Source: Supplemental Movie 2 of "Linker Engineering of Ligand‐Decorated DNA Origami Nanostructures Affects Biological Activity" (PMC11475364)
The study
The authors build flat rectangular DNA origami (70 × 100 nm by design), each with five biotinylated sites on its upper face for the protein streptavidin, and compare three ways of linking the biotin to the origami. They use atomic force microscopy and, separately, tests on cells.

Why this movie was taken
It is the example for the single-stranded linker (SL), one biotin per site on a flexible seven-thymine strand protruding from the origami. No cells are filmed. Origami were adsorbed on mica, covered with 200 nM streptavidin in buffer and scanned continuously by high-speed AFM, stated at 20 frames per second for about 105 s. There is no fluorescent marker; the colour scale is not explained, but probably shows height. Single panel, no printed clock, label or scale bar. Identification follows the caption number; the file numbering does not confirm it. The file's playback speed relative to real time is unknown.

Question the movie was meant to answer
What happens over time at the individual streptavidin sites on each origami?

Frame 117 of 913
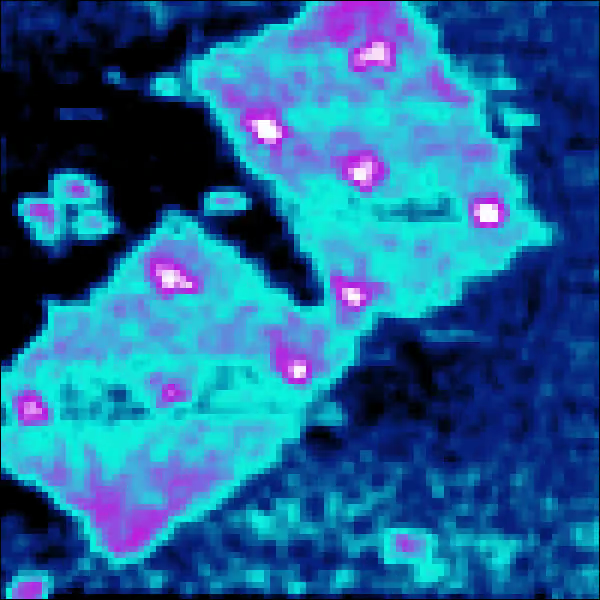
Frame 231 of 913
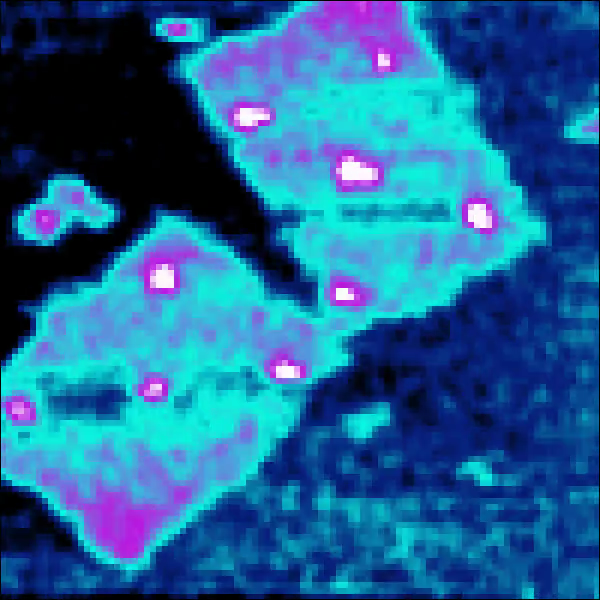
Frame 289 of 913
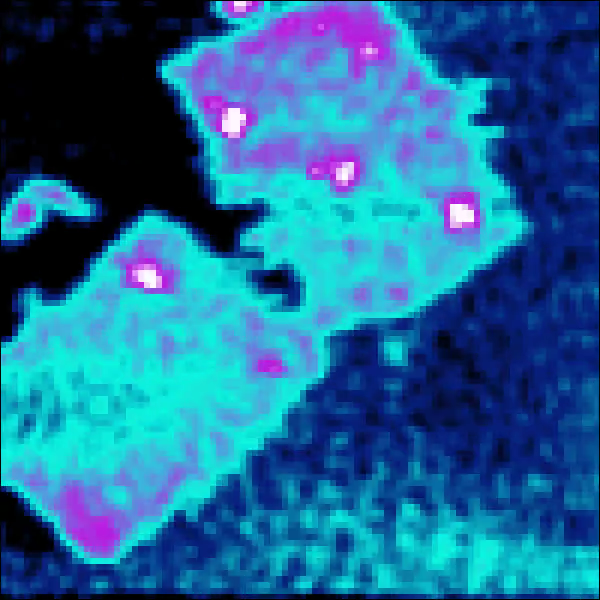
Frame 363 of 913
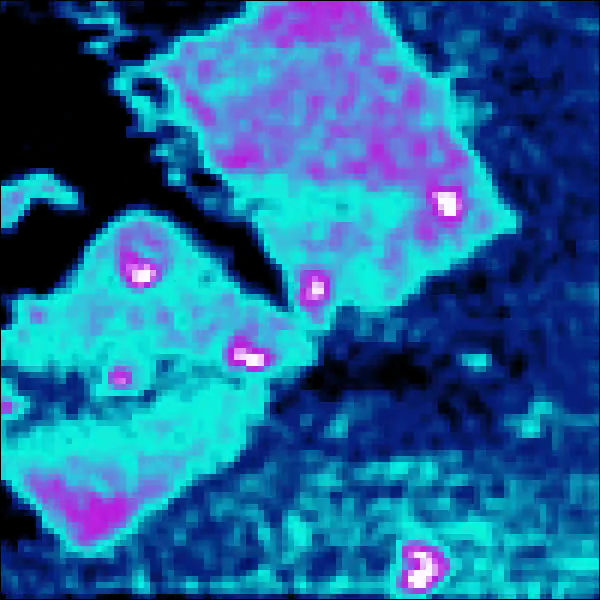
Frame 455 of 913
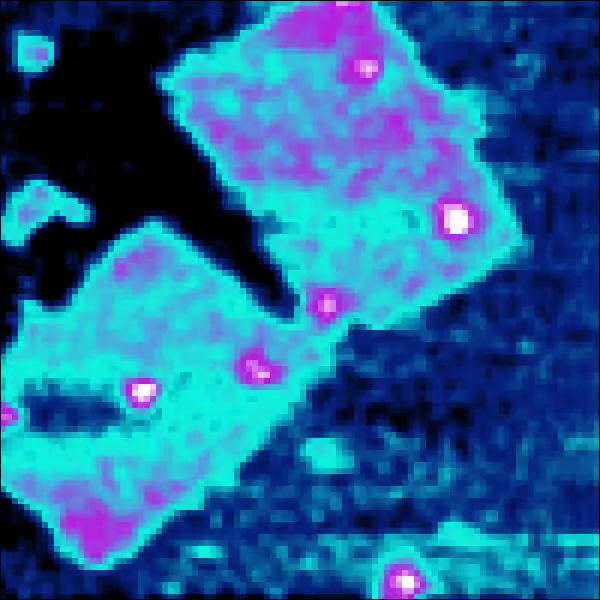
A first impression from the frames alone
Burst of losses across two separate origami. Notes and frames: six proteins leave within about twenty frames, two of them in the same sampled scan. At frame 289 the upper sheet's edge beside the contact is also ragged, then heals at once. Two sheets sharing one event points to a common cause rather than independent bond lifetimes. Inference: a short rise in tip force or feedback overshoot, with the ragged edge as a second sign of it. Five of the six refill within about sixty frames, so the pulse mostly broke the protein's hold rather than removing the biotin.

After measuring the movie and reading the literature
Six proteins leave two origami almost together
Six of nine streptavidin proteins on two DNA sheets left within about twenty movie frames and all six places later refilled, but the departures came at five separate sampled frames, and the bunching is not clearly beyond chance given how often these proteins come and go.

The test that would settle the cause, the microscope's error channel, is unpublished, and the shuffling test is borderline. What follows separates the losses, which are seen, from their cause, which is not.

The movie shows two DNA origami sheets carrying streptavidin on single flexible biotin strands, scanned continuously with free streptavidin present. I converted colours to approximate height, corrected drift and followed ten sites and six bare patches.

The losses are real. Six of nine occupied sites empty between frames 279 and 299, three on each sheet. Upper centre and upper right stay; upper left flickers but is not scored as lost. All six losses appear at four cut-off settings, and bare patches show no matching change. Two sites on nearly the same scan rows empty in one sampled step; the rest go at 287, 291, 297 and 299. All six refill, five within 60 frames and the last at 413, so working biotin remained. The ragged edge at 289 and a cut at 291 are visible.

A shared cause is less secure. The sites lose protein 37-43 times in the movie. Shifting each trace in time makes six losses in twenty frames unusual (p=0.008-0.031); redrawing losses from occupied frames does not (0.064-0.127). Allowing for the choice of window length gives 0.014-0.069 and 0.142-0.232. Losses at five sampled frames rule out one brief pulse, but not a harsher spell lasting about twenty frames.

Most evidence for such a spell is absent: noise is low and drift smooth, and across the movie losses do not follow ragged edges, row jumps or noise. Evidence for it remains: disturbed scans at 289-291, no other twenty-frame window with more than four losses, and a widening of sheet edges near 281. Such widening shows no link to losses outside the burst. A force rise need not appear in a height image.

Neither other movie repeats it. The conventional-linker movie shows no excess clustering, a weak test; in the bidentate movie only one of five sites ever empties.

The source paper already reports loss and rebinding with this linker and blames tip stress for falling occupancy; its pooled figures do not test timing between sites. Kielar et al. (PMC7496922) showed tip-driven streptavidin loss earlier. Only the bunching would be new, and it is one event. Ordinary turnover with a chance cluster is most likely (about 65%); a harsher spell is the main alternative (about 25%).

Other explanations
1) A spell of raised tip force or poorer tracking of about 20 frames: about 25%. For: nominal clustering; disturbed scans at 289 and 291, when upper right dims to 58 from about 105; row-jump maximum at the 96th percentile of running means, though it was already high before; sheet-edge area steps up at 279-281, the largest separate step at two of three window lengths. Against: that step is at the 92nd-97th percentile per frame and edge steps show no link with losses outside the burst (p=0.63-0.83); similar ragged frames have no nearby loss; one brief pulse cannot span the losses. Low noise does not exclude higher force. 2) A local event shared only by LC and LL: about 15% as a contributor, overlapping the others. They also empty at 321 and 325, but two coincidences have p=0.11. 3) Slower rebinding exposing normally hidden losses: about 5%. Free-protein pixels are below average (26th percentile), but off-times do not differ clearly (median 34 v 18 frames, p=0.19, n=6 v 25). 4) Spliced frames, decoding or drift artefact: under 3%. Controls stay low, drift is smooth, frame differences show no jump.

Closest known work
PMC7496922 (Kielar 2020; opened in part) is nearest: the same protein-ligand pair on DNA origami under continuous high-speed AFM. The tip removes monodentate streptavidin, average yields fluctuate strongly and depend on line rate, and lateral force from finite feedback time is proposed. It differs in being far slower and averaging 15 sites; no timing test between sites was seen in what I read. PMC11475364 (source, opened): loss and rebinding, tip stress, no cross-site timing. What is left as new is only the unproven bunching of one set of six losses. PMC12257290 (not opened, abstract only): density limits of streptavidin arrays. PMC11821051 (not opened, abstract only): speed, tracking and force trade-off in dynamic AFM.

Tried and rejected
Lateral jump of stage or sheets: smooth drift only. Height compression or raised noise: noise is lower, and most sheet heights unremarkable; one lower-sheet patch was low, at the 22nd percentile. Losses linked to ragged edges, row jumps or free protein: no association. Edge-area step as a sign of loss: p=0.02 at one of three window lengths, 0.63 without the burst. Background-area step: p=0.009 at one of three window lengths among many tests, 0.075 without the burst; not relied on. Longer empty times: p=0.19. Clustering in the conventional-linker movie: none. Burst as a cut-off artefact: rejected, all six losses persist at four settings.

